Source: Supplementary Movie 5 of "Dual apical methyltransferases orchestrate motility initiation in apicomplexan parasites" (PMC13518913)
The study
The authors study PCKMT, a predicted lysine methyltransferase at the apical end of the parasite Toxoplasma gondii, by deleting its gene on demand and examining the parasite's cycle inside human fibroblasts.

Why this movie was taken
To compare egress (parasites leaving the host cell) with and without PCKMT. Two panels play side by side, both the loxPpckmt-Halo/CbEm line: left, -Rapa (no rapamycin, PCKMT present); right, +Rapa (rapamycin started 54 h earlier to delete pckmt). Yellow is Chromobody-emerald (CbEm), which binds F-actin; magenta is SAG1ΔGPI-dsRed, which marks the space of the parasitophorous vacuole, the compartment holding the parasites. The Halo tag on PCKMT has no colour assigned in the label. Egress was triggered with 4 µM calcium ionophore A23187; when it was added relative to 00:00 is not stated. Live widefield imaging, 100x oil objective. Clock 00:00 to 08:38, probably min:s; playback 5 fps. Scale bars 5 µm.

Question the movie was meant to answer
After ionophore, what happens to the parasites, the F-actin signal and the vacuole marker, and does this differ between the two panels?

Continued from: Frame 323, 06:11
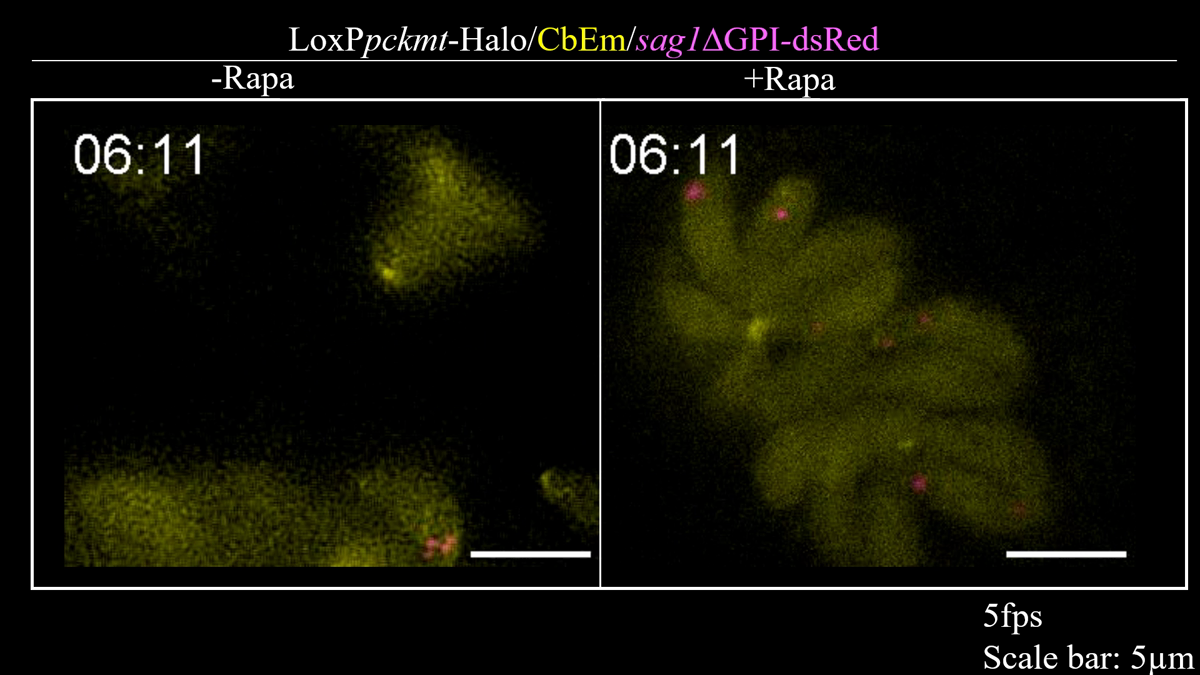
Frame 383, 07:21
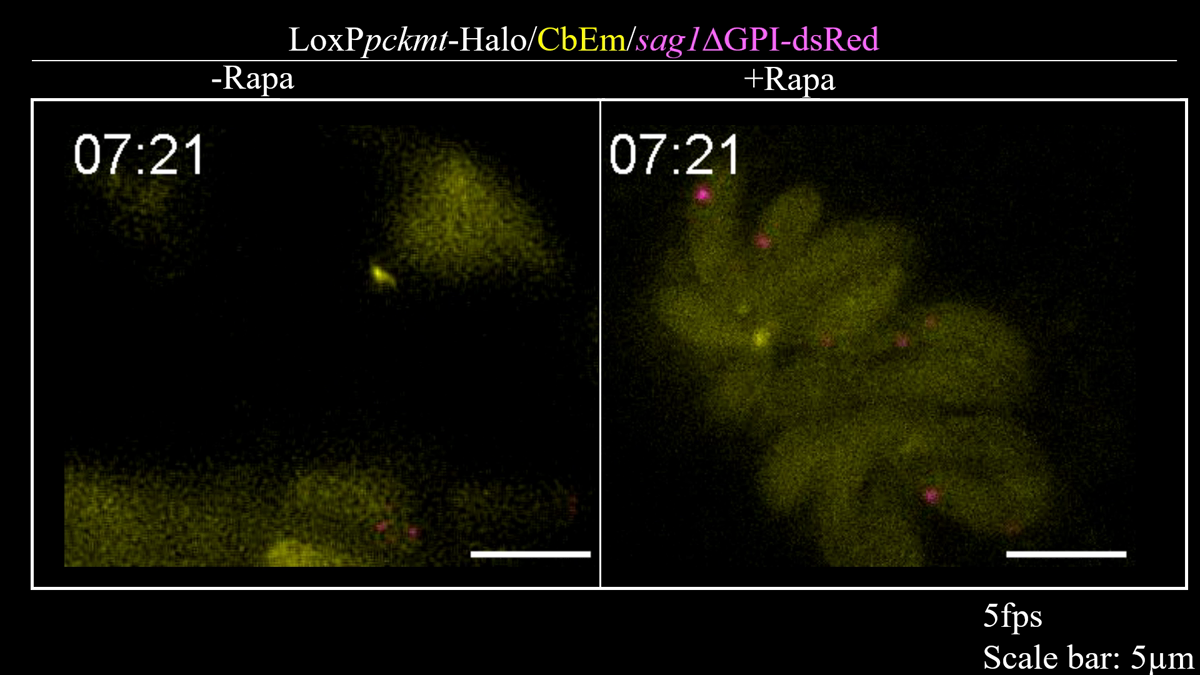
The -Rapa actin focus is being uncovered again as the blurred bodies beside it draw back. The Chromobody-emerald focus sharpens and brightens by 06:46 and moves only about half a micrometre, while the body edge retreats from about 07:14, leaving a gap of roughly 1 µm by 07:21. One reading is that a parasite is leaving its basal actin behind. However, this focus already stood without a visible body for about a minute before these parasites arrived at 05:43, so they may simply be moving off material that was never theirs. Focus and body could also lie at different depths.

Motility has not ended. A parasite with an intense actin focus touches the field edge at 06:53 and is gone by 07:00, whereas another creeps in only a few micrometres over the whole interval, so fast and slow movement coexist.

The +Rapa parasites remain together about six minutes after leakage, around a compact actin focus. In one nearly stationary parasite, dsRed puncta appear alternately near the outer end and over 1 µm farther in, and two are visible at once by 07:07-07:14. At least two granules are therefore moving in it or changing depth, consistent with internal transport persisting without egress.

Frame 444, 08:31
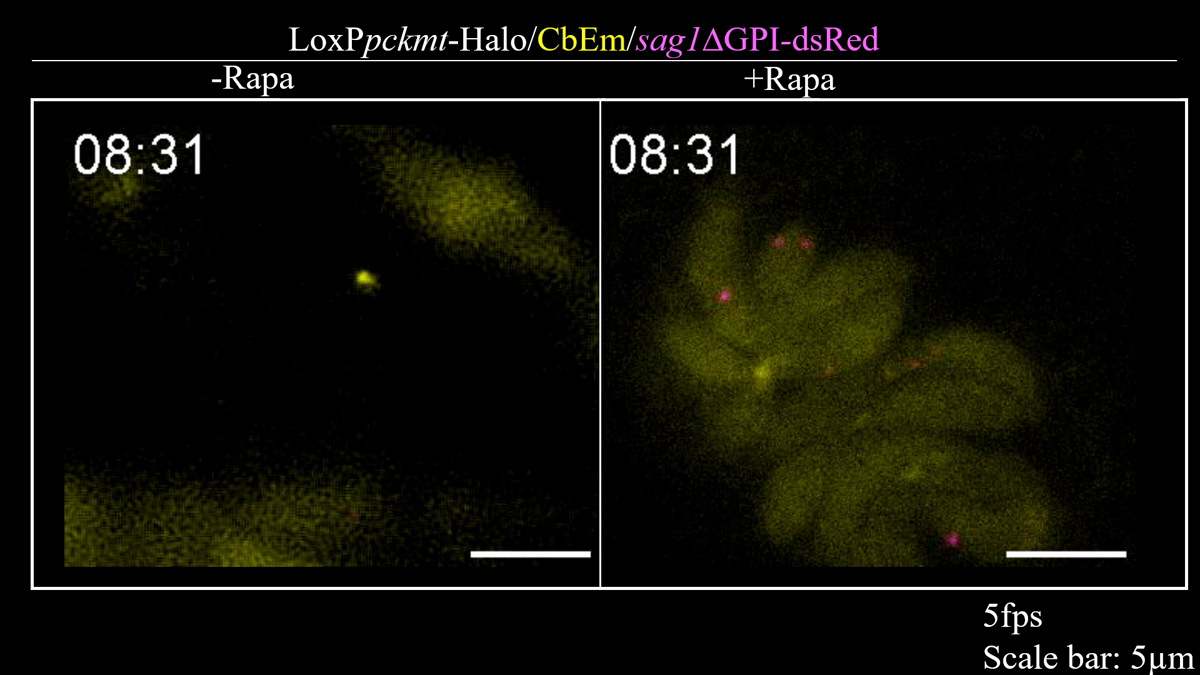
The -Rapa actin focus now stands clear of the neighbouring parasites, whose blurred mass lengthens and draws away between 07:42 and 07:49, widening the gap to about 3 µm by 08:31. The Chromobody-emerald focus moves less than 1 µm and becomes compact and round. Because it was similarly isolated before those bodies reached it, the widening gap does not show that this parasite dropped it. A free, immobile actin body that persists for minutes is still the simplest reading, and it would no longer contribute to gliding. A hidden parasite at another depth remains possible. The other visible parasites move little and blur.

The +Rapa parasites have still not egressed, over seven minutes after leakage. The cluster shifts about 1-1.5 µm almost as a unit with its persistent actin focus, suggesting host-cell movement or stage drift rather than gliding. From 08:03 a fine curved actin strand shows along one tall parasite toward the hub. Between 08:10 and 08:17 its bright outer dsRed punctum vanishes and a similarly bright one appears about 3 µm deeper, on or beside this strand. A dense granule may have run along it at about 0.4 µm/s, although inner and outer puncta also coexisted at 07:42-07:56, so separate granules changing depth could explain it. If deletion worked, this supports PCKMT acting after vacuole opening, in productive motility.

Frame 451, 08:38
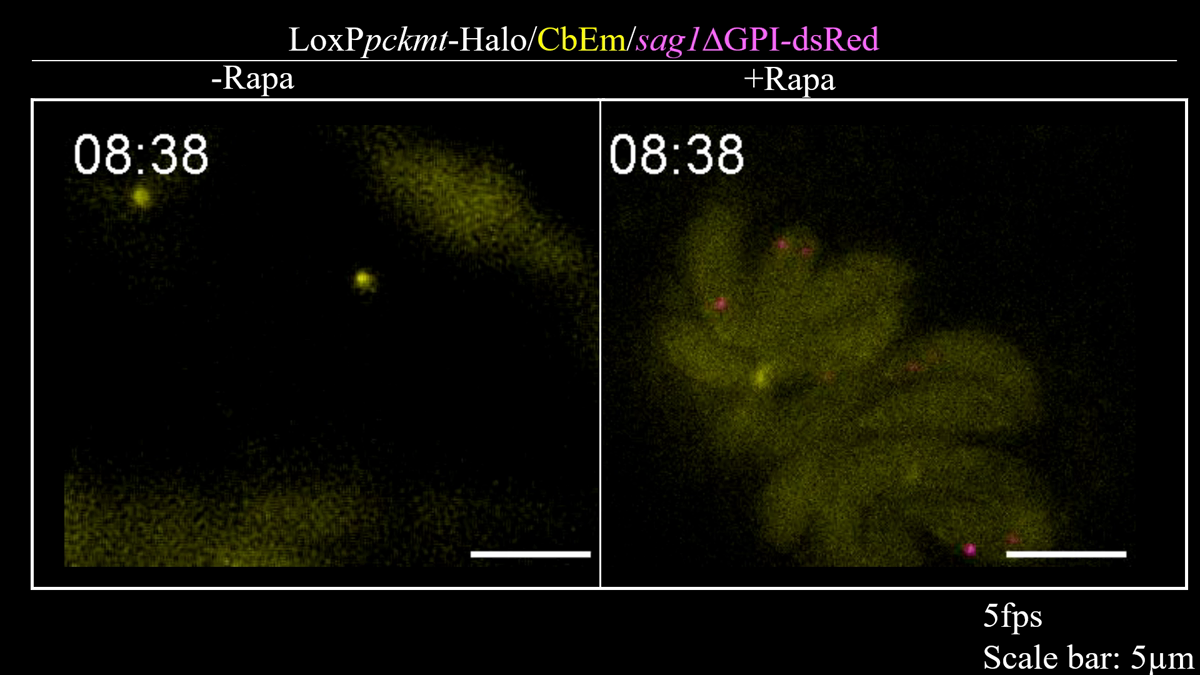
The +Rapa parasites end the recording still clustered in their opened vacuole, more than seven minutes after leakage. Their outlines and persistent actin focus barely move, while one dsRed punctum shifts by about 0.8 µm within the cluster and a weaker one is visible again where it has come and gone before. This fits internal transport continuing without gliding, although changes in depth explain the reappearance as well.

In the -Rapa field, the isolated actin focus stays put without a visible body, as expected for shed actin. A second compact Chromobody-emerald focus brightens within 7 s over a faint, blurred parasite. A weaker focus showed at nearly the same place at 07:28-07:42 and then blurred, so this one is more likely moving back into the focal plane than newly concentrating actin.

Across the movie, both vacuoles lose dsRed, but only -Rapa parasites disperse. If deletion worked, PCKMT is probably needed for productive gliding rather than vacuole opening or actin assembly as such. With one vacuole each and deletion not shown, this remains provisional.

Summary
*Toxoplasma* tachyzoites share a vacuole and an actin-rich residual body. From other work, calcium drives them out by triggering microneme secretion, which opens the vacuole, and actin-myosin gliding. At 00:00 both vacuoles hold SAG1ΔGPI-dsRed around a bright Chromobody-emerald hub. The +Rapa hub collapses by 00:21 while body signal rises, as expected if filaments disassemble. The -Rapa hub dims and fragments by 00:42, then partly recovers. Both vacuoles then lose dsRed, +Rapa mostly by 01:17 and -Rapa by 01:24.

The -Rapa parasites move out from 01:31; their footprint in the field falls by about 60% by 02:06 and almost 90% by 02:41. Several carry compact actin at the end facing the old centre, probably the basal end, and one crosses the field at 0.6-0.9 µm/s with its actin focus trailing. Parasites, perhaps from neighbouring vacuoles, cross or stop in the field until about 07:00.

The +Rapa parasites stay together until 08:38, more than seven minutes after leakage, with no clear loss of parasites from the cluster. One group splays and creeps about 3.5 µm away from the other between 01:45 and 03:44, at only about 0.03 µm/s. Its actin remnant becomes star-like around 03:02-04:54, then shrinks again. Moving dsRed puncta, probably dense granules, suggest that these parasites remain alive.

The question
The movie answers partly. The vacuole marker drains in both panels (01:17-01:24), so permeabilisation does not differ visibly. Parasite behaviour differs clearly: -Rapa parasites disperse (01:31-02:41), whereas +Rapa parasites remain clustered in the opened vacuole (03:51, 06:11, 08:38). F-actin reorganises in both, but end-localised foci accompany dispersing -Rapa parasites, while most +Rapa signal stays at a shared remnant. This places the probable PCKMT requirement at productive motility, after vacuole opening. The pattern resembles loss of AKMT, whose mutants permeabilise but stay together as rosettes after ionophore [PMC3164638] and fail to build basal actin flux [PMC6372287]. Motility may be weakened rather than abolished: in the paper's gliding movie one +Rapa parasite still completes a circle while others barely shift. The egress movie does not show whether motor activation, actin flux, adhesion or conoid function fails. One vacuole per condition, unverified deletion and unknown ionophore timing prevent a firm causal or timing claim.

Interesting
First, the +Rapa actin hub collapses almost a minute before dsRed escapes. Calcium may therefore dismantle the network independently of membrane opening. The order is clear here and agrees with earlier work in which collapse precedes motility [PMC5375643]. Time both events across many vacuoles, with and without perforin-like protein 1.

Second, the +Rapa remnant forms a star with fine strands while its group creeps slowly, and signal flickers at the outer ends of two parasites, without exit. Actin may still assemble but fail to be moved productively, or weak movement may stretch old filaments. My confidence is low to moderate. Use three-dimensional imaging with apical and basal markers, formin 1 depletion and actin inhibitors.

Third, an intense -Rapa actin focus trails a gliding parasite at 04:26, then stands without a visible body from 04:33 to 05:36 and again, about 3 µm from the nearest body, by 08:31. A glider may have shed basal actin or residual-body material at about 04:33; the bodies beside it from 05:43 to 07:14 arrived later. My confidence is low to moderate, because the focus still crept about 4 µm after slowing and a parasite at another depth could own it. Fast volumetric imaging with a plasma-membrane marker would test this.

